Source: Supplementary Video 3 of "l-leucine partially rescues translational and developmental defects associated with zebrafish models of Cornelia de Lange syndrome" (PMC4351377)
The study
The authors lower cohesin function in zebrafish embryos by injecting morpholinos against rad21, nipbla/b or smc3 at the 1- to 2-cell stage, with a random control morpholino for comparison. They raise embryos in medium with L-leucine or, as the inactive control, D-leucine, and examine growth, the heart, cartilage, cell death and protein synthesis.

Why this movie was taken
The text cites the supplementary videos for observations of the heartbeat, viewed at the gross level with a normal brightfield stereoscope. This file shows part of one embryo in a single panel. The file's caption and frames carry no label, so which morpholino and which leucine treatment it shows, and the embryo's age, are not known; it may be a control. There is no fluorescent marker: the yellow-brown tone is transmitted light, and no colour is described as a reporter. There are 270 frames of 640 by 480 pixels; the time between frames and the scale are not given.

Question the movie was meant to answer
Does the heart of this embryo beat, and at what rate and with what regularity?

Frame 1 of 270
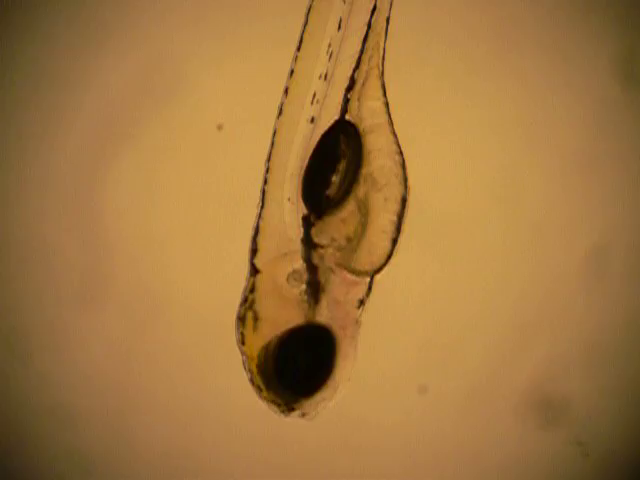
This is a zebrafish larva in side view, head down, with its heart tucked beneath the throat between the eye and the front of the yolk-filled belly. In zebrafish, pacemaker cells at the venous inflow start each beat; the atrium contracts, then the ventricle, and valves keep blood moving forward to the gills and body. Cohesin, loaded onto chromosomes by Nipbl, helps regulate gene expression, including genes for heart development and protein synthesis, so its loss could alter heart form or rhythm. L-leucine, which can stimulate TOR-dependent translation, is being tested as a remedy; this larva's treatment is unknown.

The larva looks well advanced: the eye is densely pigmented, melanophores line the back, flank and belly, and the ear vesicle lies behind the eye. The dark oval above the yolk is probably a gas-filled swim bladder, suggesting roughly four days or older, although considerable yolk seems to remain. The pinkish tissue ahead of the yolk probably contains blood in or near the heart, and no grossly swollen pericardium is evident. The jaw is too faintly outlined to judge. A single frame cannot show beating; that will require repeated movement of the heart wall or blood here.

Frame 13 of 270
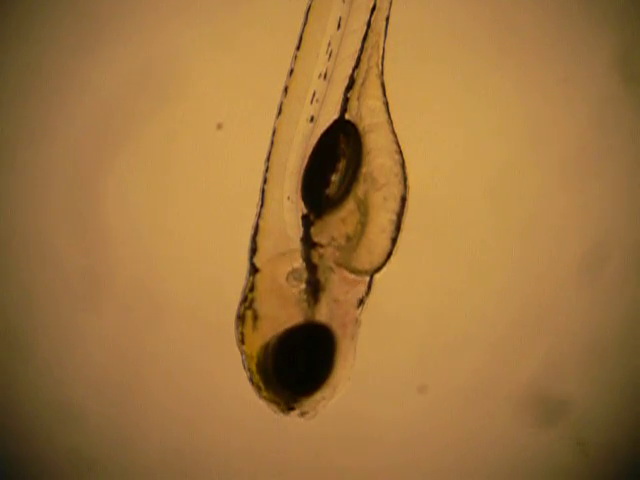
The heart completes a full beat here, with blood passing from one chamber to the next. Haemoglobin-rich blood first reddens a band along the yolk's front border, frames 1 to 5, where the atrium receives venous return. Over about two frames that band pales and a patch beside the ventral melanophores reddens, deepest near frame 7, as the atrium empties into the ventricle. The ventral patch fades by about frame 11, presumably as the ventricle ejects toward the gills, and the band by the yolk is red again at frames 12 and 13. The chambers are named from this order and from their usual places in larvae; the thin walls are hard to trace, but the moving blood outlines them.

The opposite colour changes in two neighbouring places rule out whole-field lighting flicker as the cause. The trunk, eye, ear vesicle and swim bladder hold still, so the larva is resting or anaesthetised, and no body twitch mimics the beat. One cycle cannot test regularity, and the frame interval is unknown.

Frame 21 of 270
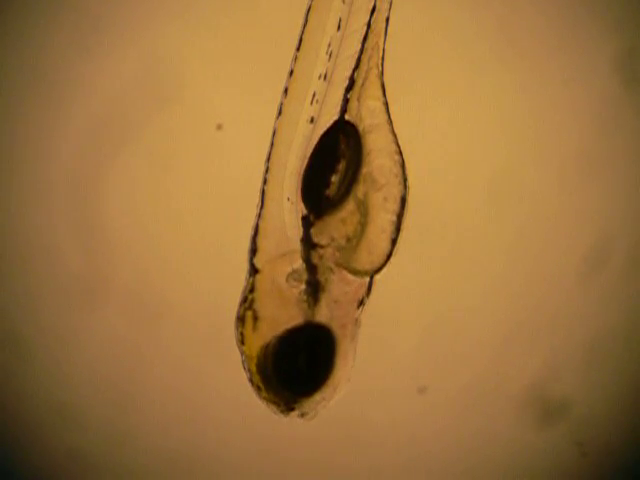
The heart passes a second load of blood from atrium to ventricle. The atrial band along the yolk's front border is reddest around frame 16, then gives way at about frame 17 to a red patch against the ventral wall, fullest near frame 19 and thinning by frame 21 as the ventricle begins to eject. The ventricle thus starts to fill about 12 frames after its previous filling near frame 5.

The two chambers redden in turn, as a valved two-chamber pump requires. The illumination of the empty medium also drifts, but it changes everywhere together and cannot move the colour from one chamber to the other. The trunk and head stay still, without distinguishing rest from anaesthesia. At 30 frames per second a 12-frame cycle would be 2.5 beats per second, but the frame interval is not given.

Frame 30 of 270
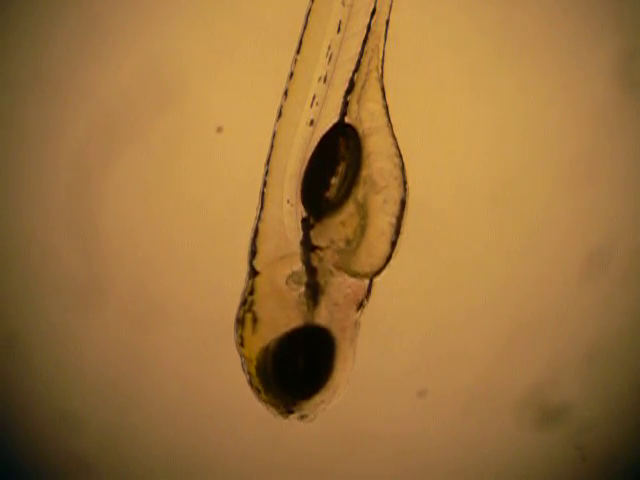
The heart finishes ejecting one stroke and begins the next. The ventricle beside the ventral wall empties at about frame 22, the atrium reddens along the yolk's front border until frame 28, and by frames 29 to 30 the red has moved back toward the ventral wall as the atrium empties into the ventricle. This is the third ventricular filling, starting near frame 29 after earlier ones near 5 and 17, so the spacing is again close to 12 frames. Three fillings begin to suggest a steady rhythm.

The transfer takes only about two frames, whereas the atrium refills over about six. Rapid atrial contraction and slower passive venous filling would explain that difference. The larva itself stays at rest: its slight displacement is shared by specks in the medium, so the field moved rather than the trunk or jaw.

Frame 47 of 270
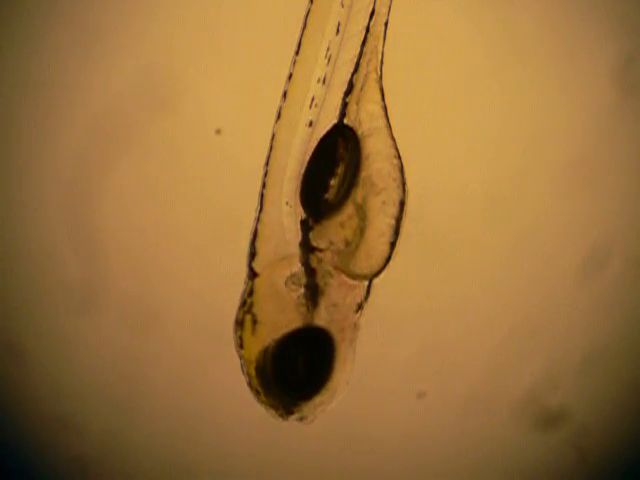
The heart keeps cycling blood through its two chambers. The ventricle beside the ventral wall is red near frame 31 and pale by about 35, the atrium along the yolk's front border is full around frame 39, and the ventricle fills again from frame 40, is reddest near 42 and empties by about 46. The band by the yolk is already reddening once more as the ventricle pales, so atrial filling overlaps ventricular ejection.

Four ventricular fillings, starting near frames 5, 17, 29 and 40, give a mean cycle of about 11.7 frames with little spread. That is a rate in frames; beats per second need the frame interval, which is not given. The larva makes no trunk, eye or jaw movement of its own, its slight shift being shared by specks in the medium, and there is no pericardial swelling.

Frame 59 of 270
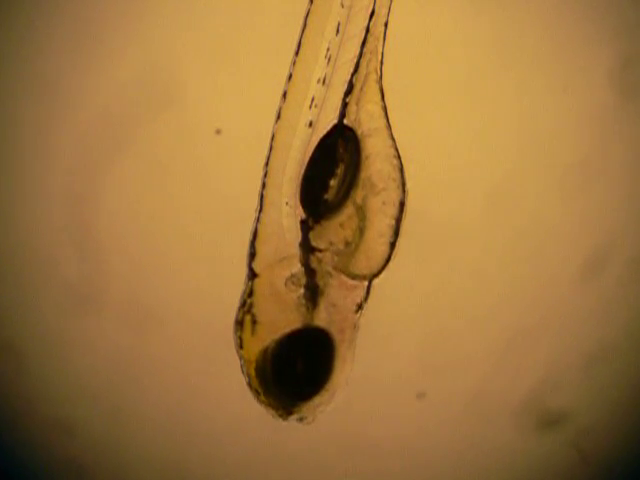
The heart completes another beat in the same order. Blood reddens the atrium along the yolk's front border around frame 50, passes at about frame 52 into the ventricle beside the ventral wall, which is red at frames 53 to 55, and leaves the ventricle by about 57. By frame 59 the atrial band is red again while the ventral patch is pale, presumably because the ventricle has ejected toward the gills as venous blood refills the atrium.

The filling begins about 12 frames after the previous one near frame 40, so the rhythm holds over five beats. If the camera ran at 30 frames per second, the rate would be near 2.5 beats per second, within the usual larval range, but the frame interval is unknown. The trunk and eye stay still, so neither swimming nor a body twitch accounts for the change.

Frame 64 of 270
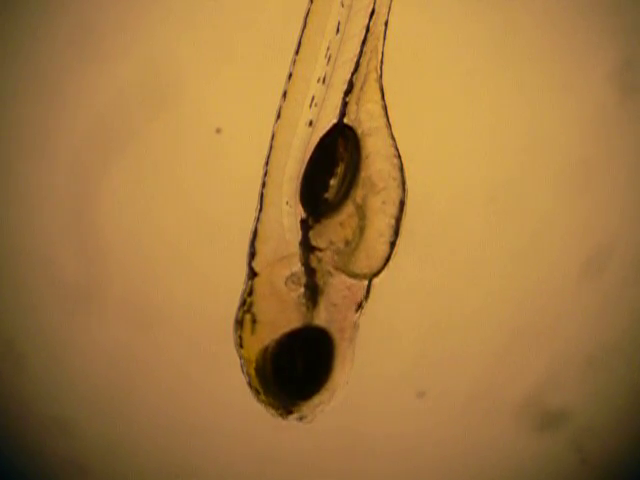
The atrium holds its load and then begins to empty into the ventricle. A red band lies along the yolk's front border at frames 59 to 62, the atrium filled by venous return, while the ventral tissue is pale. At frames 63 to 64 that band breaks up and the red spreads toward the ventral wall, where the ventricle lies. This is the atrial contraction phase of one beat rather than a whole cycle.

The ventricle began filling near frame 52 last time, so this onset comes about 11 frames later, slightly early but in keeping with the rhythm so far. The trunk, eye and yolk border stay in place, so the quiet body neither causes nor hides the shift.

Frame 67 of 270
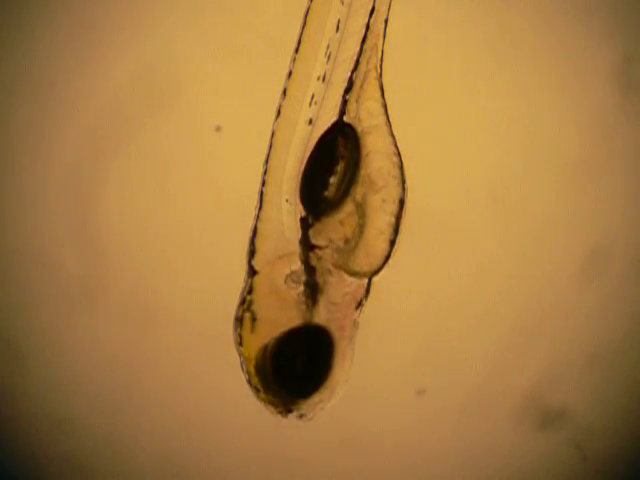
The atrium finishes emptying and the ventricle fills. The red left between the two chambers at frame 64 settles against the ventral wall by frames 65 to 67, while the band along the yolk's front border turns pale. Blood leaving one place as it arrives in its neighbour is the atrium-to-ventricle step of the beat, and it takes only two or three frames.

The ventricle was last full around frames 53 to 55, so it reaches the same state about 12 frames later. These three frames show one phase of the cycle and add no new interval beyond that. The head, trunk and snout shift together with specks in the medium, so neither a twitch nor a jaw movement is evident.

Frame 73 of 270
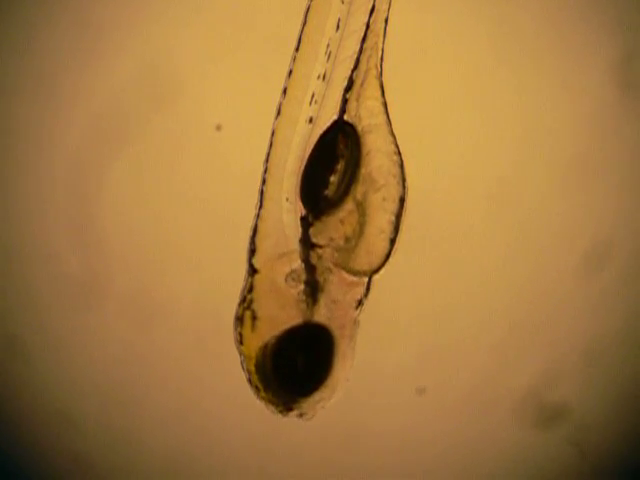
The ventricle empties and the atrium refills. The red patch beside the ventral wall is present at frames 67 to 68, thins by 69 and is gone by about 70, as expected if the ventricle has ejected its blood toward the gills. As it pales, a red band builds along the yolk's front border from about frame 70 to 73, where venous blood collects in the atrium. The tissue therefore does not simply become paler: the colour moves to the other chamber.

The ventricle stays red for about half of each cycle, and the atrium for the other half, so the chambers alternate one for one. The trunk, eye and ear vesicle keep their places, and the snout shows no movement of its own, so there is no sign of jaw opening.

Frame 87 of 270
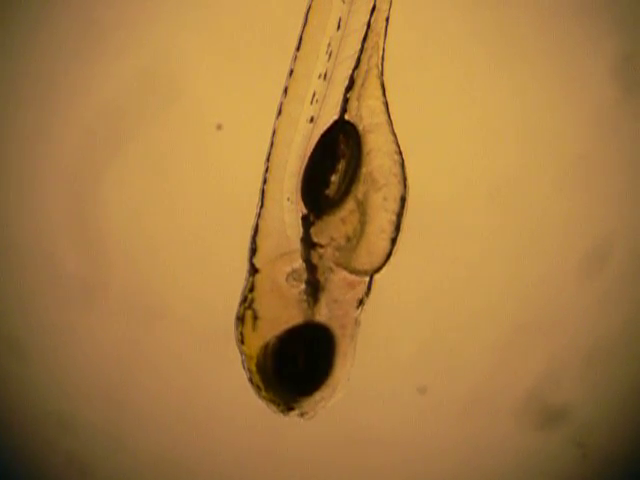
The heart completes one more beat and prepares the next. The atrium is full along the yolk's front border at frame 74, the ventricle beside the ventral wall fills from about frame 75 and is red at 76 to 79, and it has emptied by about 81. The atrium then refills, and its red band is densest at frames 86 to 87, just as it starts to pass blood ventrally again.

The red seen late in ventricular filling, near frame 79, and the red against the yolk at frame 87 lie in different chambers. Their spacing of about eight frames is therefore the time from ventricle to the next atrial filling, not a short beat. From one ventricular filling to the next is still about 12 frames, from 75 to 87, with no sign of arrhythmia. The trunk, eye and mouth stay still.

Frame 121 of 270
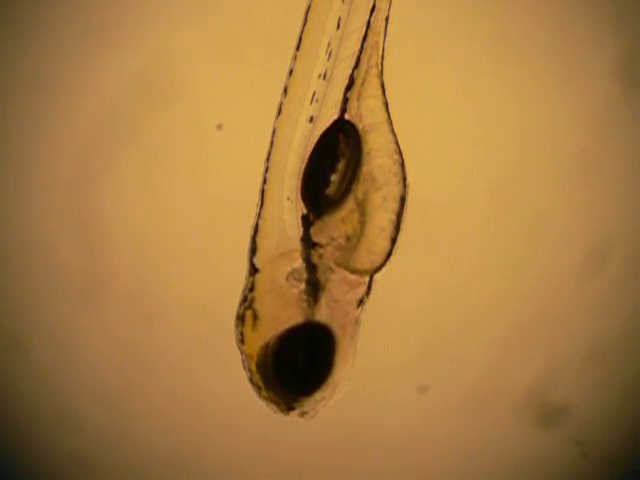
The heart beats steadily through these 34 frames, sending three loads of blood from atrium to ventricle. The ventricle beside the ventral wall starts to fill near frames 87, 98 and 110, is red around 90, 101 and 113, and is pale again by about 93, 104 and 117. In between, the atrium reddens along the yolk's front border around frames 97, 109 and 121. Each atrial filling is followed by one ventricular filling, so conduction between the chambers is one to one.

The intervals are 11 to 12 frames, as before, with no missed or extra beat. Views five or six frames apart fall near opposite phases of such a cycle, so sparse sampling can make a regular beat look like random patchiness. The larva's trunk, eye and mouth remain still, and the pericardial region does not swell.

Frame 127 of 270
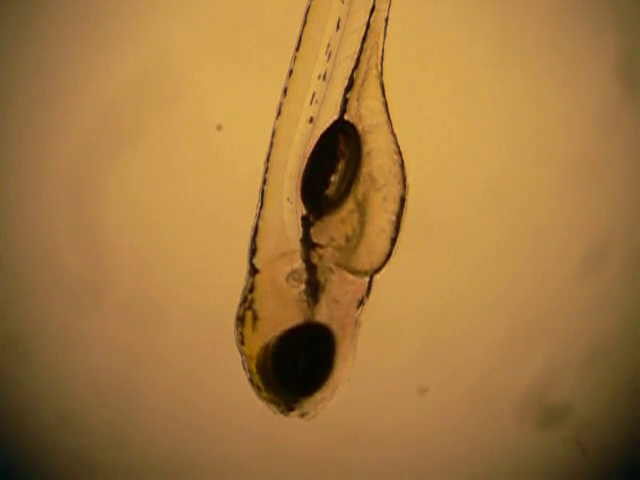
The heart carries out the atrium-to-ventricle half of a beat. The atrium is full along the yolk's front border at frames 121 to 122; at frame 123 its band breaks up and red appears toward the ventral wall; and at 124 to 126 the ventricle there is red while the tissue by the yolk is pale. By frame 127 the ventral patch starts to fade as the ventricle ejects.

The reddening near frame 123 is therefore true filling, since one chamber loses colour as the other gains it, which lighting of the empty medium cannot do. It starts about 12 frames after the previous filling near frame 110. Six frame steps cover half a cycle, so no full beat is expected here. The larva stays at rest.

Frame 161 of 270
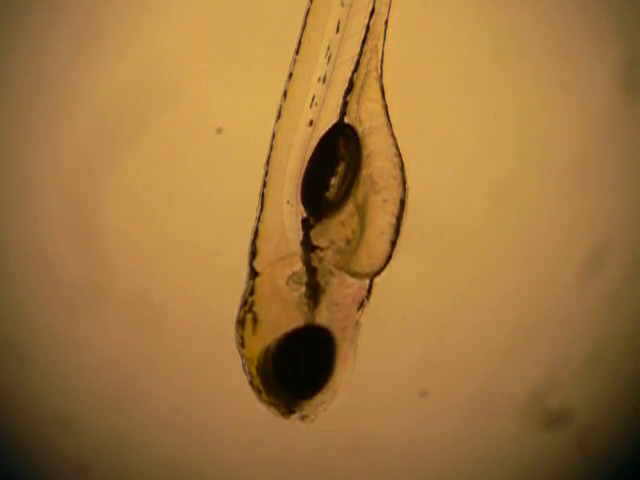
The heart pumps three loads of blood from atrium to ventricle in this stretch. After the ventricle empties near frame 128, the atrium fills along the yolk's front border by 133 and passes its blood ventrally at about 134; the ventricle is red around 136 and pales by about 140. The same order follows with the atrium full near 144 and the ventricle red near 148, then with the atrium full near 156 and the ventricle red at 159 to 161.

The ventricular fillings start near frames 134, 146 and 157, again 11 to 12 frames apart. The resemblance between views about 23 frames apart is two such cycles. Uniform lighting flicker could not make neighbouring chambers alternate. The larva stays at rest, moving only with the specks in the medium, and its pericardial region shows no visible swelling.

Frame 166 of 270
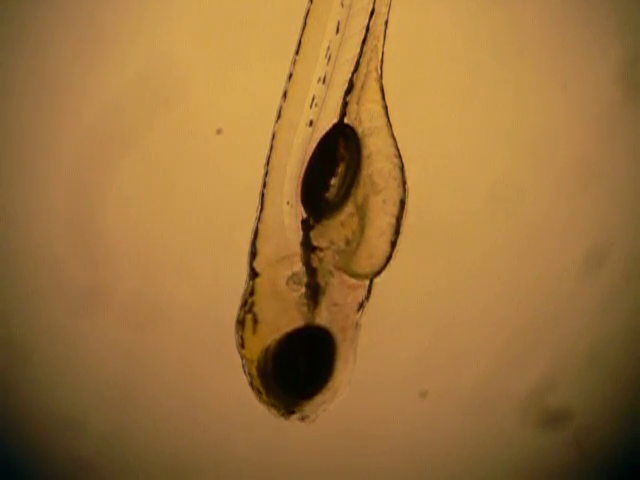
The ventricle ejects and the atrium refills. The red patch beside the ventral wall at frame 161 fades by about 163 to 164, as expected if ventricular blood is leaving toward the gills, and by frame 166 a red band has formed along the yolk's front border where the atrium lies. The overall lighting also varies in these frames, but it cannot explain one chamber losing colour while its neighbour gains it.

This is the second half of the beat whose filling began near frame 157, so it arrives on schedule. Five frames cannot give another interval. The larva's trunk, eye and mouth stay still, so no body movement masks or mimics the beat.

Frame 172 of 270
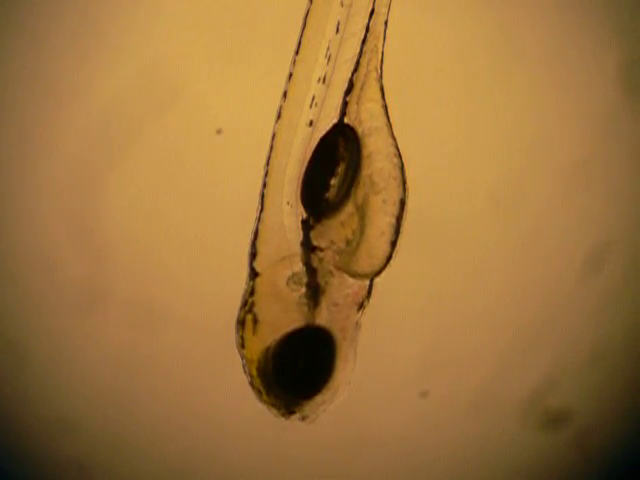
The atrium finishes filling and contracts, and the ventricle takes up its blood. The band along the yolk's front border is reddest around frame 168; at about 169 the red moves toward the ventral wall, where the ventricle is red at frames 171 to 172 and the tissue by the yolk is pale. The reddish spot at frame 171 can thus be assigned to the ventricle, because it appears as the atrial band disappears.

The ventricle began filling near frame 157 in the previous beat, so this onset again comes about 12 frames later. The larva stays at rest, with no jaw or trunk movement, and the rhythm shows no pause.

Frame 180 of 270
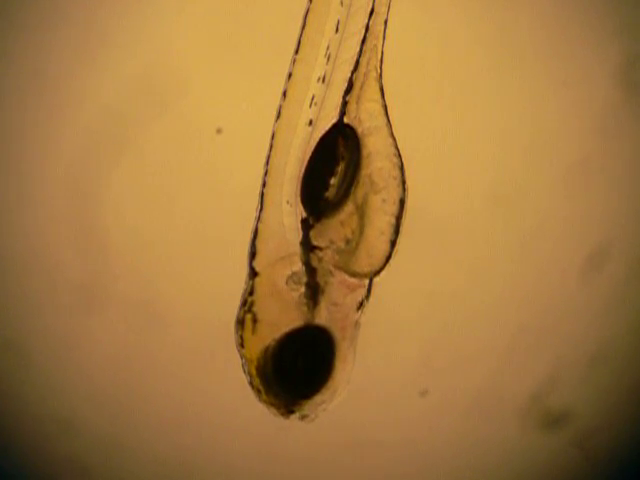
The ventricle empties and the atrium refills. The red patch beside the ventral wall at frame 172 is fading by about 174 to 175, and red then builds along the yolk's front border until the atrial band is dense at frame 180. The atrium therefore gathers venous blood over about six frames, much longer than the two or so frames it needs to pass that blood to the ventricle.

The flush near the yolk is filling and not flicker, since it follows ventricular emptying as it has in earlier beats. The span is shorter than one cycle, so it adds no new interval. The larva's trunk, eye and mouth stay still.

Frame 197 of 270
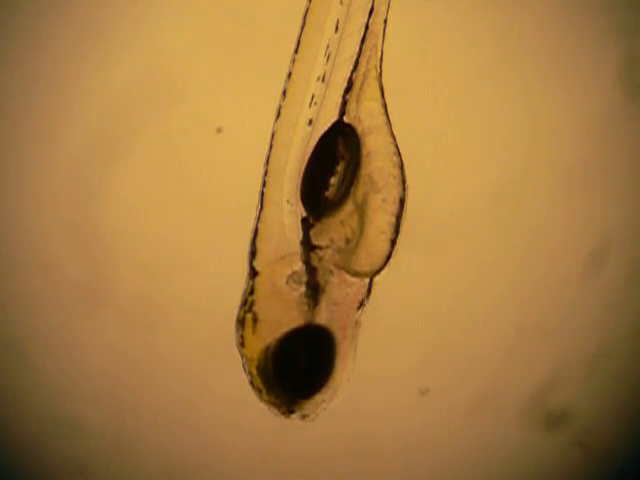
The heart completes one beat and most of another. The full atrium passes its blood ventrally at about frame 181; the ventricle is red near 183 and has emptied by about 186. The atrium refills along the yolk's front border by about 191, and the ventricle fills again from frame 193, is red at 194 to 196 and is fading by 197 as it begins to eject. So the red moves from the chamber next to the yolk to the one beside the ventral wall twice.

These fillings start about 12 frames apart, and each is preceded by one atrial filling. Separate blood cells in the trunk vessels cannot be resolved, so peripheral flow is not shown directly, but the alternating chambers show that the heart is pumping. The larva's trunk and eye stay still.

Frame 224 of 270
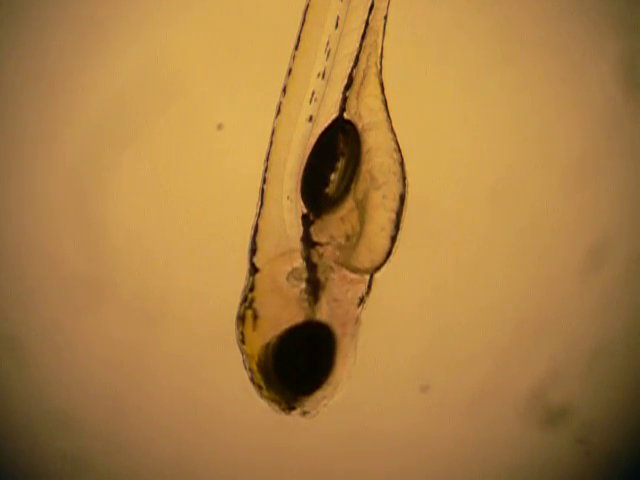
The heart fills and empties its ventricle twice more. The ventricle beside the ventral wall finishes emptying near frame 198, refills from about 204, is red at 206 and pale by about 210, then refills from about 216, is red at 218 to 219 and pale by about 222. The atrium along the yolk's front border is full just before each filling, near frames 203 and 215, and is reddening again at 224. Haemoglobin-rich blood passing between the chambers explains this alternation; lighting that changes the whole field does not.

Together with the filling near frame 193, the onsets are 11 to 12 frames apart, the same interval as in the earlier beats. The rhythm is regular so far in frames, though the frame interval is unknown. The larva stays at rest, so no trunk or jaw movement explains the change.

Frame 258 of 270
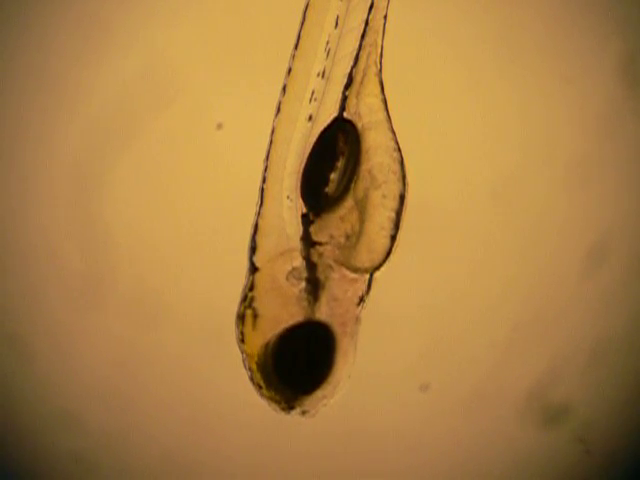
The heart completes three beats over these 34 frames. The atrium is full along the yolk's front border near frames 226, 238 and 250, and each time its blood moves within two frames to the ventricle beside the ventral wall, which is red near 230, 242 and 253 and pale by about 233, 245 and 257. At frame 258 the atrial band is reddening again.

The fillings start near frames 227, 239 and 251, about 12 frames apart, so the established rhythm continues without a missed beat. Neither chamber shows a lasting build-up of blood, so each load is being passed on, and the ventral outline does not swell. The larva stays at rest.

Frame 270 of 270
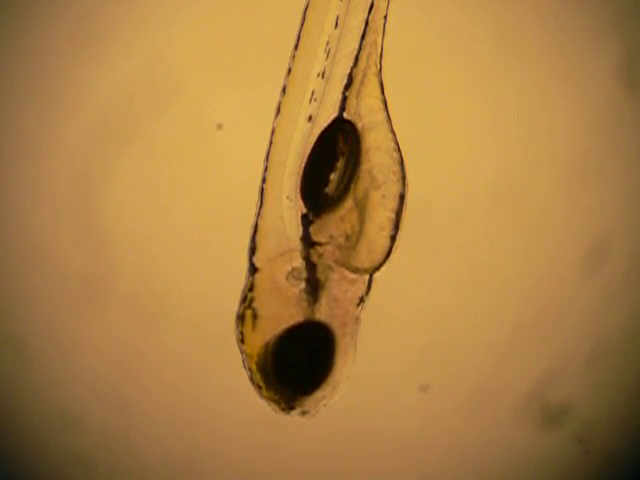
The heart makes its last complete beat of the movie. The atrium is full along the yolk's front border at frame 262, the ventricle beside the ventral wall starts filling near 263, is red at 264 to 267 and is pale by about 269, and the atrium is beginning to refill at frame 270.

This is the 23rd ventricular filling. From the first, near frame 5, to this one the cycle averages 11.7 frames, with single intervals of about 10.7 to 12.3 frames, a spread of less than half a frame around the mean. Every atrial filling is followed by one ventricular filling, so there is no sign of dropped beats, pauses or atrioventricular block. The rate per second still depends on the unstated frame interval. The larva remains at rest without pericardial swelling. A regular beat cannot by itself place it among control, cohesin-depleted or L-leucine-treated animals.

